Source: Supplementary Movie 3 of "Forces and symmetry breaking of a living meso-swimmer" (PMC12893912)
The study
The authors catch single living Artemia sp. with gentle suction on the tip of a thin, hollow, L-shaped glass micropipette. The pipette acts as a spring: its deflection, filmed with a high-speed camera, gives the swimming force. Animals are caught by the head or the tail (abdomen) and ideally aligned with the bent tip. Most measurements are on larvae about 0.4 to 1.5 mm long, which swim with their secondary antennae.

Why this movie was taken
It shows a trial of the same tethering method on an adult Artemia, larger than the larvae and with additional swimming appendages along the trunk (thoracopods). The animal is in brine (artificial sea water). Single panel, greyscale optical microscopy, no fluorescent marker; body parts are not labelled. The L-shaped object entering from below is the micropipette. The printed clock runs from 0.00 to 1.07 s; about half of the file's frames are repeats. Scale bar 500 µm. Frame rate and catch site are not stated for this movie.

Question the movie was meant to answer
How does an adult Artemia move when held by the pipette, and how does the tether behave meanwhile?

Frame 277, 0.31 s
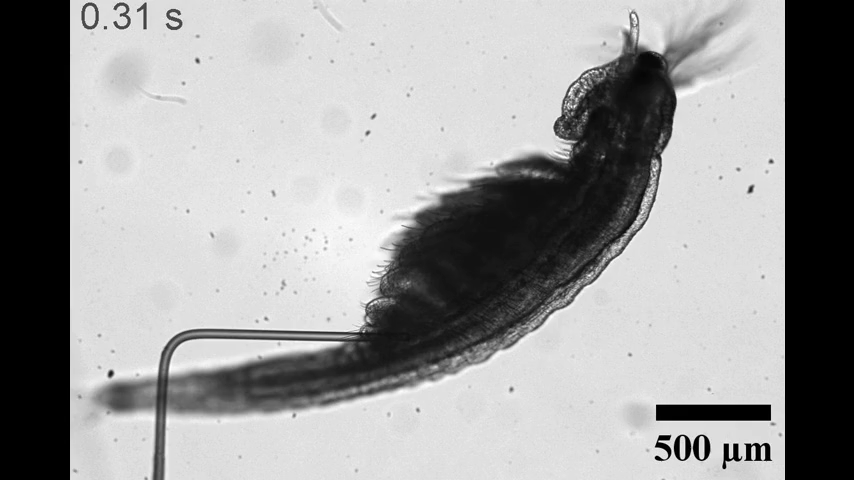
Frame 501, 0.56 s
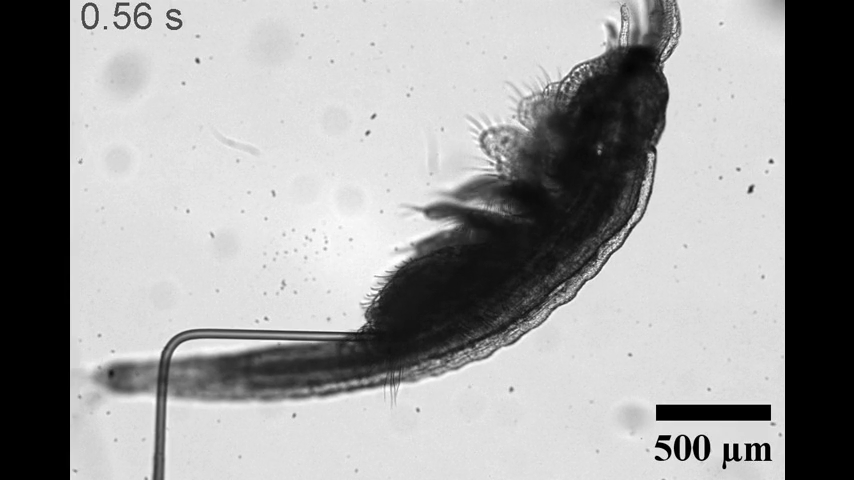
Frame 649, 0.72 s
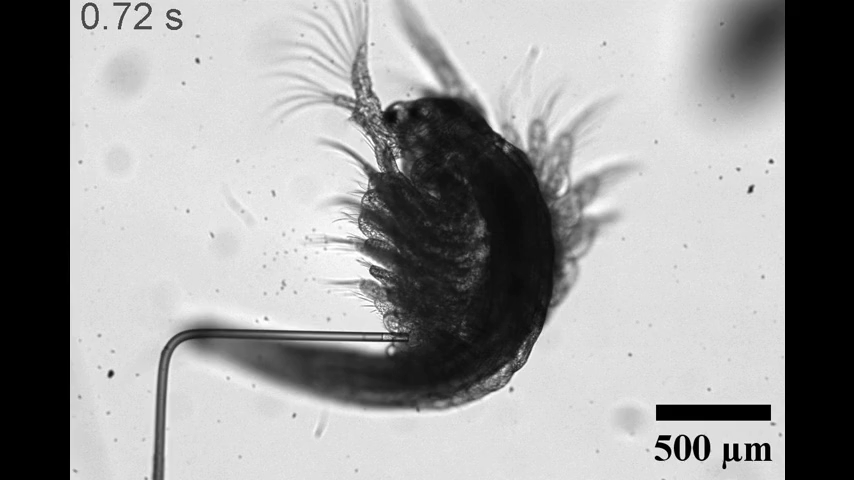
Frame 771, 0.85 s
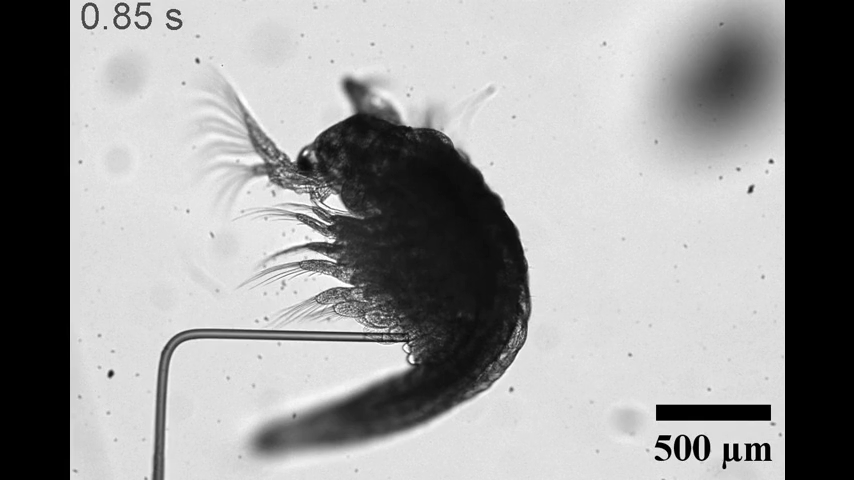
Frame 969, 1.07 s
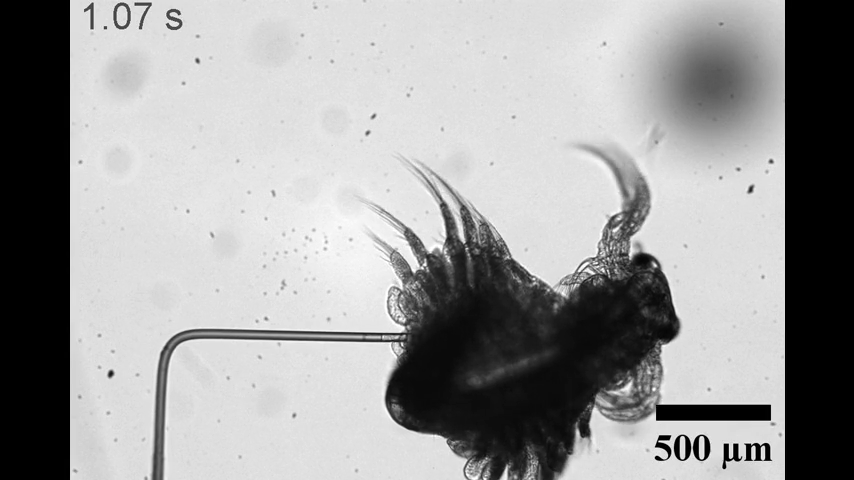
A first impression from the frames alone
Thoracopods stop in a splayed posture for about two cycles while the second antennae keep beating close to schedule. Seen: up to about 0.58 s both limb sets share a cycle of about 0.14 s. After recovery spreads at 0.61-0.64 s, the thoracopods stay spread with no packing wave until about 0.84 s. The antennae still fan forward at about 0.70 s, sweep back by about 0.76 s and are forward again by 0.85 s, roughly where the old rhythm puts them. Inference: the two rhythms can run separately, and a stop command reaches the trunk limbs but spares the antennae. The background treats the thoracopods only as extra swimming appendages and does not mention such a split. This is one event, and roll partly hides the limbs.

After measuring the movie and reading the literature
Trunk legs pause while swimming antennae keep beating
In one held brine shrimp, filmed once as it curled and twisted, the travelling wave along the trunk legs stopped for about a fifth of a second while the swimming antennae made two more strokes close to their old timing; why this happened was not tested.

First, the limits. This is one event in one animal in one view. No second camera, repeat bend or nerve recording exists here, and an independent optical-flow check gave no output. The three other movies opened show larvae without working trunk legs, so none can test it.

The animal first swims with antennae and trunk legs sharing one beat. Antennal events recur every 124-128 file frames, about 0.140 s, and each cycle a packed wave travels along the legs.

At about 0.64 s the last wave runs out and the legs stay evenly spread while the body curls and rolls. A kymograph along the leg row shows near-parallel bands from about frame 585 to 740. Mismatch in movement between row segments is 12-14 units in five of five baseline windows and 1.6-2.5 at frames 641-760. The same measure sees the earlier waves. The line was hand-placed and may absorb some movement, but individual near-row tips remain visible, without a packed gap.

During this pause the antennae make two strokes with elbow flexion and setal fanning. Protraction appears at about frames 585 and 715 (595 and 721 predicted); mid-strokes fall at about 670 and 793 (655 and 781 predicted, from a slightly different marker). So they keep time within about 10% of a cycle, by eye. The observation stands for roughly 1.5 cycles.

Several measurements narrow the meaning. Brightness along the leg row still varies, mainly early in the pause, and segment mismatch rises to 5.0 at 761-795. Legs drift backward together from about frame 740, then sweep collectively at 795-845, with or just after an antennal stroke, as the body re-extends. The wave does not visibly return before the film ends. The third antennal cycle is about 0.11 s late, so the antennae are not spared throughout.

The best reading, untested, is a struggle manoeuvre: legs held out through the curl, then used in a joint stroke. A slow collective gait or mechanical interference from curl or pipette remain possible. A stop command in the nervous system is not shown.

The paper uses this movie for escape from suction and the metachronal gait. No passage found, nor Figs 1-3 or Supp. Fig. S11, reports the split; Figs 4-6 and Supp. Fig. S14 were not viewed. Separate use of head and trunk limbs and task-dependent leg coordination are known in other crustaceans. What is left as new is this one timed example in Artemia, and older Artemia swimming studies could not be opened.

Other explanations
1. Switch to a slow collective leg stroke, not a stop. For: collective drift from about frame 740, collective sweep at 795-845 with an antennal stroke, collective re-spread with the next protraction at 943-969. Against: bands nearly level for about 585-740, longer than one old cycle. Likelihood 0.3; overlaps the main reading.
2. Mechanical interference from the deep curl or from the pipette near the hind thorax. For: the tip sits beside the rear limbs and the body is strongly curved. Against: spreading begins at frames 571-591, before the deepest curl, and front limbs far from the pipette stop too. Untested; likelihood 0.2.
3. Roll hides a continuing small wave. Against: near-row tips are individually visible over frames 641-800 with no packed gap. A small in-depth wave is not excluded. Likelihood 0.08.
4. Antennal movement is passive, carried by the head. Against: elbow flexion, stem extension and setal fanning relative to the eye, in 2 of 2 strokes. Likelihood 0.03.
5. File artefact. Against: kept frames all differ and the clock advances regularly. Likelihood below 0.02.

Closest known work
Nearest opened: PMC12893912 (source; passages read). Same movie, escape from suction and metachronal thoracopods. What is left as new: leg wave interrupted while antennae make two strokes, then a collective leg sweep.
PMC10303694 (mantis shrimp; passages read): metachronal power stroke with near-synchronous recovery; coordination modified between behaviours. Same: leg coordination varies with task. Differs: no limb set arrested while another continues in the passages read.
PMC3480368 (copepod nauplii; passages read): phase delays among limbs, and in copepodites cephalic limbs for swimming, feeding and sensing while thoracic legs are specialised for jumping, metachronal in the power stroke and synchronous in recovery. Same: separate use of head and trunk limb sets. Differs: other group, no mid-rhythm arrest in the passages read.
PMC10068603 (krill tail flip; passages read): escape by body flexion; cites crayfish moving pleopods during the tail flip. Differs: tail thrust, no antennal rhythm.
PMC7576154 (opened for keywords only): no mention of Artemia found.
PMC12211559 and PMC10697607: abstracts in search results only.
From memory, leads only, not opened: Barlow and Sleigh on Artemia swimming; Williams on larval limb use. They may describe antenna-leg coordination.

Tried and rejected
Pipette deflection as a force readout: the vertical-limb trace is corrupted before about frame 580 by the tail crossing it, and arm-y peaks of about 1 px at frames 620 and 655 fall while the tail passes the arm; not used.
Dense optical flow with affine removal, meant as an independent test of leg stillness: no output. The claim rests on the hand-placed kymograph plus frames seen by eye.
A lighter kymograph to frame 880 is too dark beyond about frame 835; the ending rests on frames seen by eye.
Ten literature searches gave no paper on Artemia antenna-thoracopod coordination apart from the source.

